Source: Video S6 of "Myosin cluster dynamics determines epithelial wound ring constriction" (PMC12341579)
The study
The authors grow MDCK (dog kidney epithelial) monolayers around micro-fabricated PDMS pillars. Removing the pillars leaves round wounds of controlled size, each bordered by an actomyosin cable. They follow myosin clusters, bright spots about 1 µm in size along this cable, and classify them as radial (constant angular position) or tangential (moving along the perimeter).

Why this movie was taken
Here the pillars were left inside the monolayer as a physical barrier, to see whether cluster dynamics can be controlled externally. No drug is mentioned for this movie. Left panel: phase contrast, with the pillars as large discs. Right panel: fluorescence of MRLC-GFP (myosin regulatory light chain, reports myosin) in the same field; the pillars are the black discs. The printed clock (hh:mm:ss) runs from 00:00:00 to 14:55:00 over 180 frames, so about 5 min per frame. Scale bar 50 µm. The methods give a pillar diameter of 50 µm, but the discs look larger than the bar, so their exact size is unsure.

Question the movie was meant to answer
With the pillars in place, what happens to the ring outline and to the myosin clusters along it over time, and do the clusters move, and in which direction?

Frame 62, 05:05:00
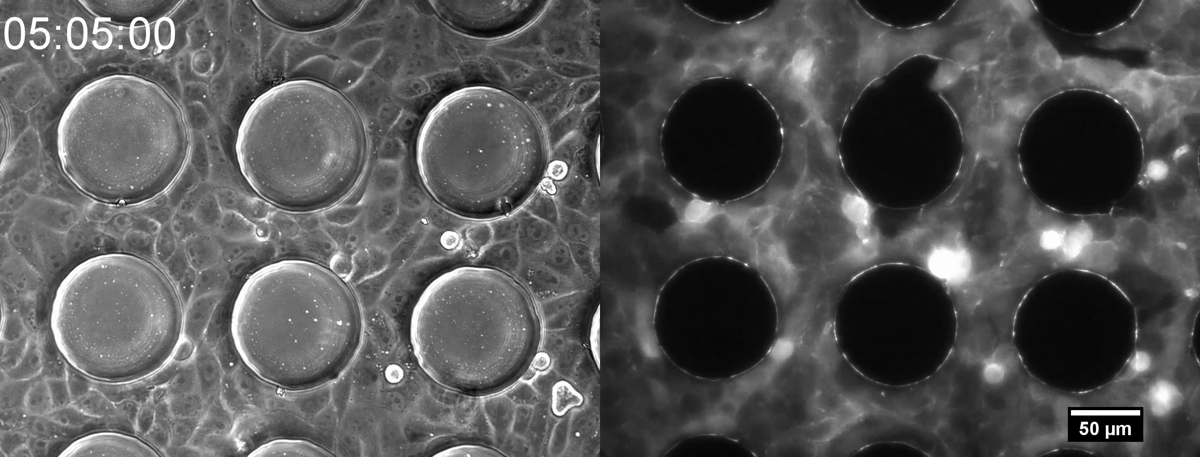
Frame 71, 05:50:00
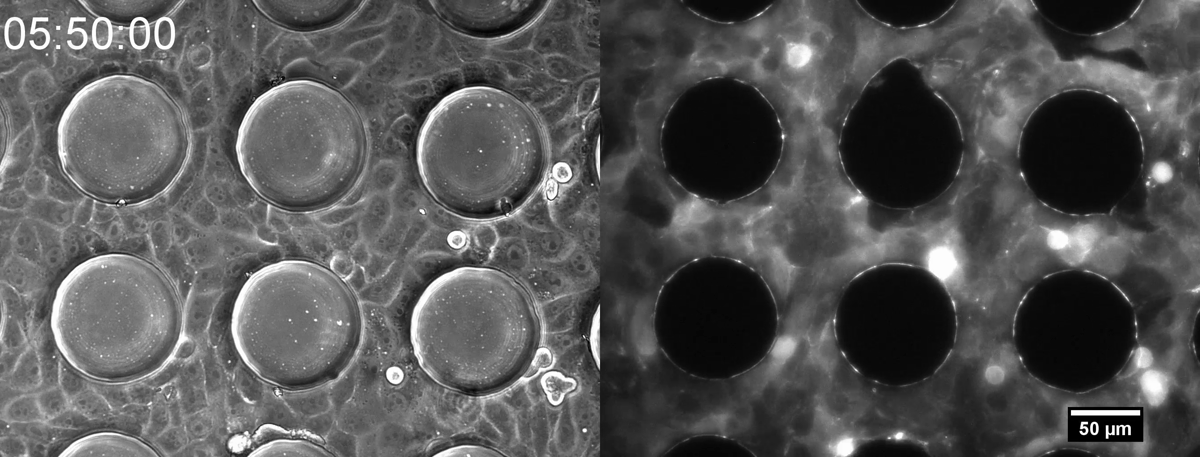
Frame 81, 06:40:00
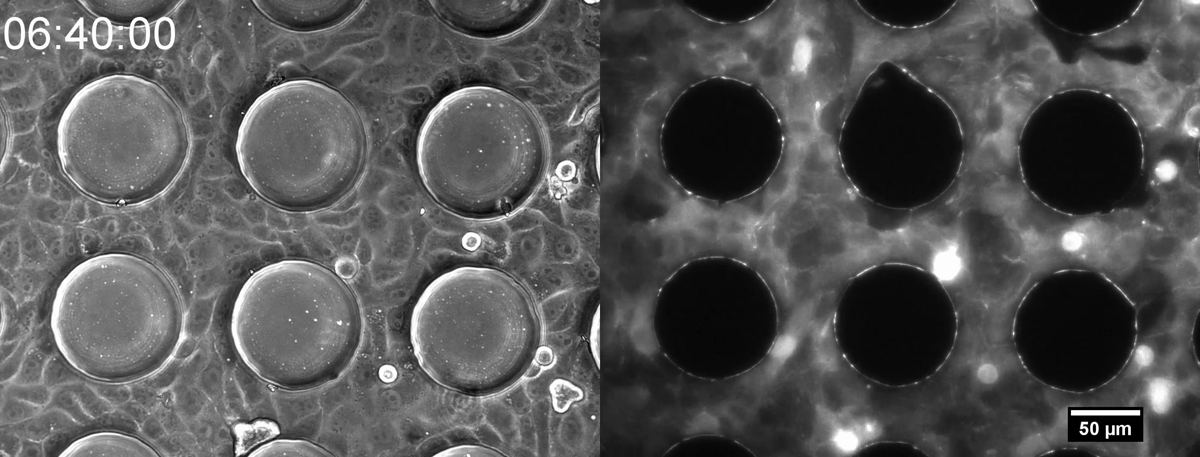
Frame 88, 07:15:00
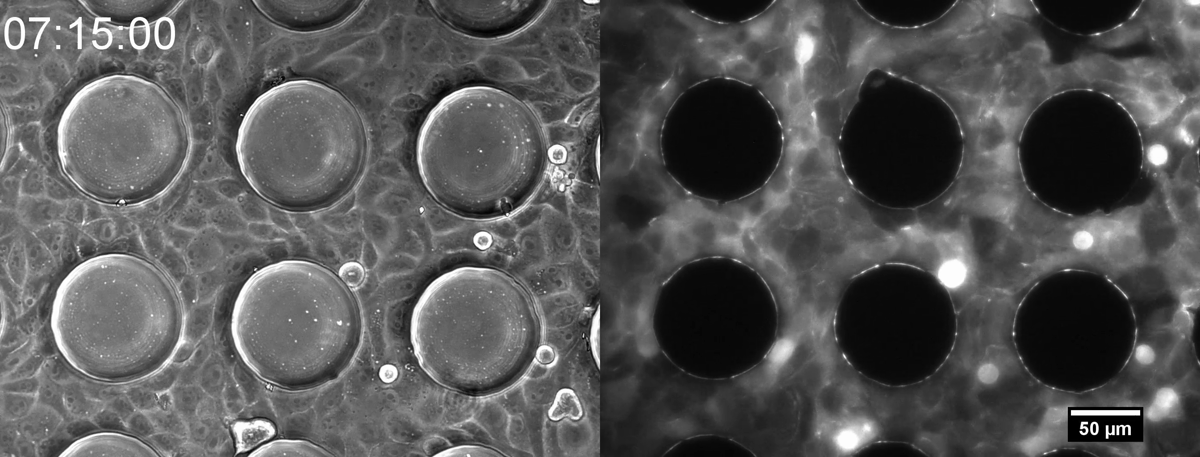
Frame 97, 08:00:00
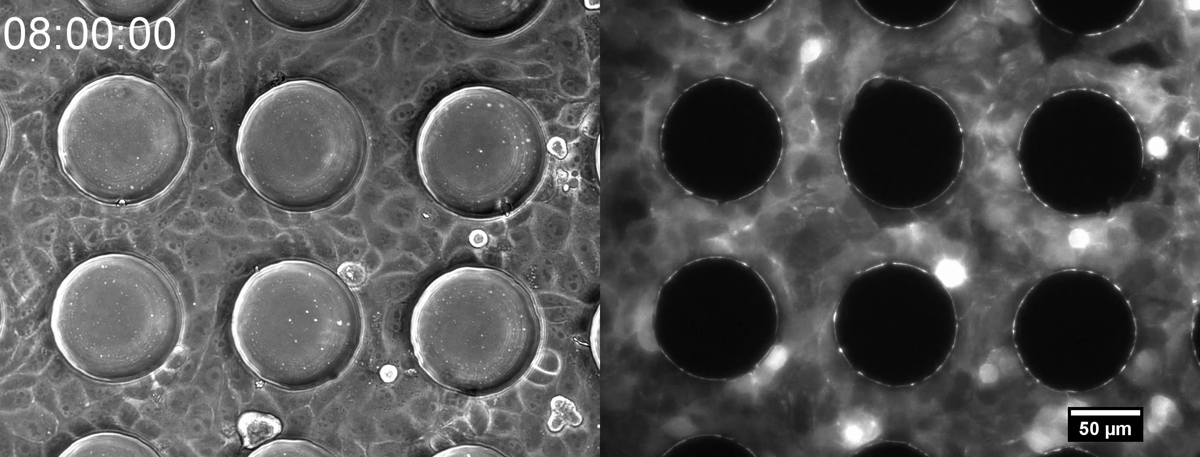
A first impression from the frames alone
Myosin looks like a continuous streak where the cable runs straight and like separate beads where it hugs the curved pillar. Seen: the lower-right arc shows a near-continuous MRLC-GFP streak while its outline is cornered and straightened, around 06:20-07:15. It resolves into separate beads after the circle is restored, from about 07:30. A short straight segment beside the spur on the upper-right ring also looks more continuous than the beaded arcs that follow the pillar. Inference: local load or loss of pillar contact may convert clustered myosin into a more uniform cable, so clustering would depend on boundary contact or curvature as well as contractility. In the lower-right case the corner precedes the brightening, so myosin may be responding to load. Counter-evidence: the large free corner of the upper-middle ring carried only a faint line, so free edge alone is not sufficient.

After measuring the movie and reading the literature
Smooth or beaded myosin does not follow straightness
One stretch of the myosin cable around a pillar does look like a smooth streak and later becomes short bright spots, but it was just as smooth while still curved against the pillar, and it shortened as a neighbouring cell border slid along the pillar rather than because the cable stopped being straight.

Border cells around each fixed pillar carry a myosin cable that in places looks beaded and in places smooth. The first reader proposed that it is smooth where it runs straight and beaded where it hugs the pillar, so that wall contact or curvature would promote clustering.

First, the limits. The movie has no junction marker, clusters are barely resolved, and the one event explained below is a single arc. Some measurements lean the reader's way: all six turning correlations are positive and one ring (lower-middle) exceeds its null; off-wall windows are slightly smoother when pooled; and the one usable free wound shows a weak trend, rho 0.24 against a limit of 0.21.

The lower-right streak is real, beside a corner of up to 7-8 pixels at frames 59-84. But it was already smooth from frame 36, while mostly curved against the pillar: variation was 0.18 when curved and 0.15 when straight. It then shortened from about 22 to 5 um, grew about 1.4-fold denser, and became more uniform inside. In phase contrast the cell border at the corner slid about 15 degrees along the pillar between frames 76 and 106, and the streak's end moved with it. So the bright edge probably shrank as neighbours took over the arc. Whether the streak is one cell or two is uncertain, since a second phase line lies within its range. The corner did not clearly lead the brightening.

Across pillar rings the rule fails. Bead contrast has no trend with straightness in 5 of 6 rings, where an injected 30% effect would give 0.23-0.32. The smooth share of bright stretches is lower on straight than on curved, touching arcs in 6 of 6, though beyond chance in only 2. Distance from the wall is null or reversed within rings. The flat upper-right segment sits beside a notch that stays put for about 60 frames, probably a pillar flaw or debris.

Edge shortening does not explain all streaks: of 30 followed in four rings, 13 persisted, 11 split, 5 shortened and 1 vanished. Streaks turning into beads is therefore common here, and does not need a corner; its cause is untested.

The paper does not analyse this relation. It describes clusters held between junctions and fusing (Fig. 1C; Fig. S9; text). The nearest other papers are the same group's cytokinetic rings, where smooth myosin becomes clustered at constriction (PMC4932180), and curvature-dependent cable intensity in shaped MDCK gaps (PMC4510701). Nothing new remains beyond a negative result and one followed event. A weak curvature effect cannot be excluded.

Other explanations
1) Straightness or loss of contact makes myosin uniform (first reader). For: all six turning correlations are positive, LM above null; pooled off-wall contrast lower; mmc3 radial ring 0.24, just above null. Against: size well below the injected 30% effect; smooth share lower on straight arcs in 6 of 6; wall-distance tests null or reversed within rings; LR smooth before straightening. As a main control 0.05; as a weak contribution 0.15.
2) Myosin coalesces or splits within a cell edge that does not shorten (self-organisation; fusion is described in the paper). For: 11 of 30 streaks split without any cornering requirement; tracks merge and separate. Against, in LR: signal falls 3-fold and the border moves. LR event 0.2; a good candidate for the other streaks.
3) Limited sampling blurs close clusters into a streak. For: ~0.72 um pixels, stair-step stripes. Against: no pixel-axis dependence; separate beads are resolved in the same frames. Sole cause 0.08.
4) UR flat segment lies on a pillar flaw or debris: the notch at 60-68 deg stays put for ~60 frames. 0.6 for that segment.
5) In free wounds, clusters sit at kinks and so make curved parts beaded (Fig. S8 shows junctions deformed near clusters). Could produce the mmc3 trend; untested.

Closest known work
PMC12341579 (source, opened) is nearest: same rings; clusters confined by junctions, fusing, cable density constant. Not in it: cornered outlines, streak shortening with a sliding border.
PMC4932180 (opened; same group): cytokinetic rings go from near-homogeneous myosin to periodic clusters at the onset of constriction; blebbistatin makes it homogeneous. Same contrast of states, but driven by contractility, with no wall contact.
PMC4510701 (opened): shaped MDCK gaps, actin and phosphomyosin in the cable highest at negative curvature. Links curvature to amount, not to streak against beads.
PMC4309897 (not opened; openings).
Left as new: only a negative result on the straightness rule and one followed edge-shortening event; no new phenomenon.

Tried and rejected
Arc straightness (sagitta, turning) and wall distance as predictors; lagged correlation of corner and myosin in LR; pixel-axis aliasing. First mmc3 analysis rejected (threshold inside the noise) and redone. My earlier statement that smooth curved windows simply outnumber straight ones used raw counts; replaced by shares of bright windows. Segment tracker merges two pieces at frames 84-86 and loses the piece after ~102; those rows were not used. Radial tracing is unreliable at the UR spur and UM free corner; excluded from the raw-CV test. Generalising edge shortening to all streaks: rejected by the census (5 of 30).

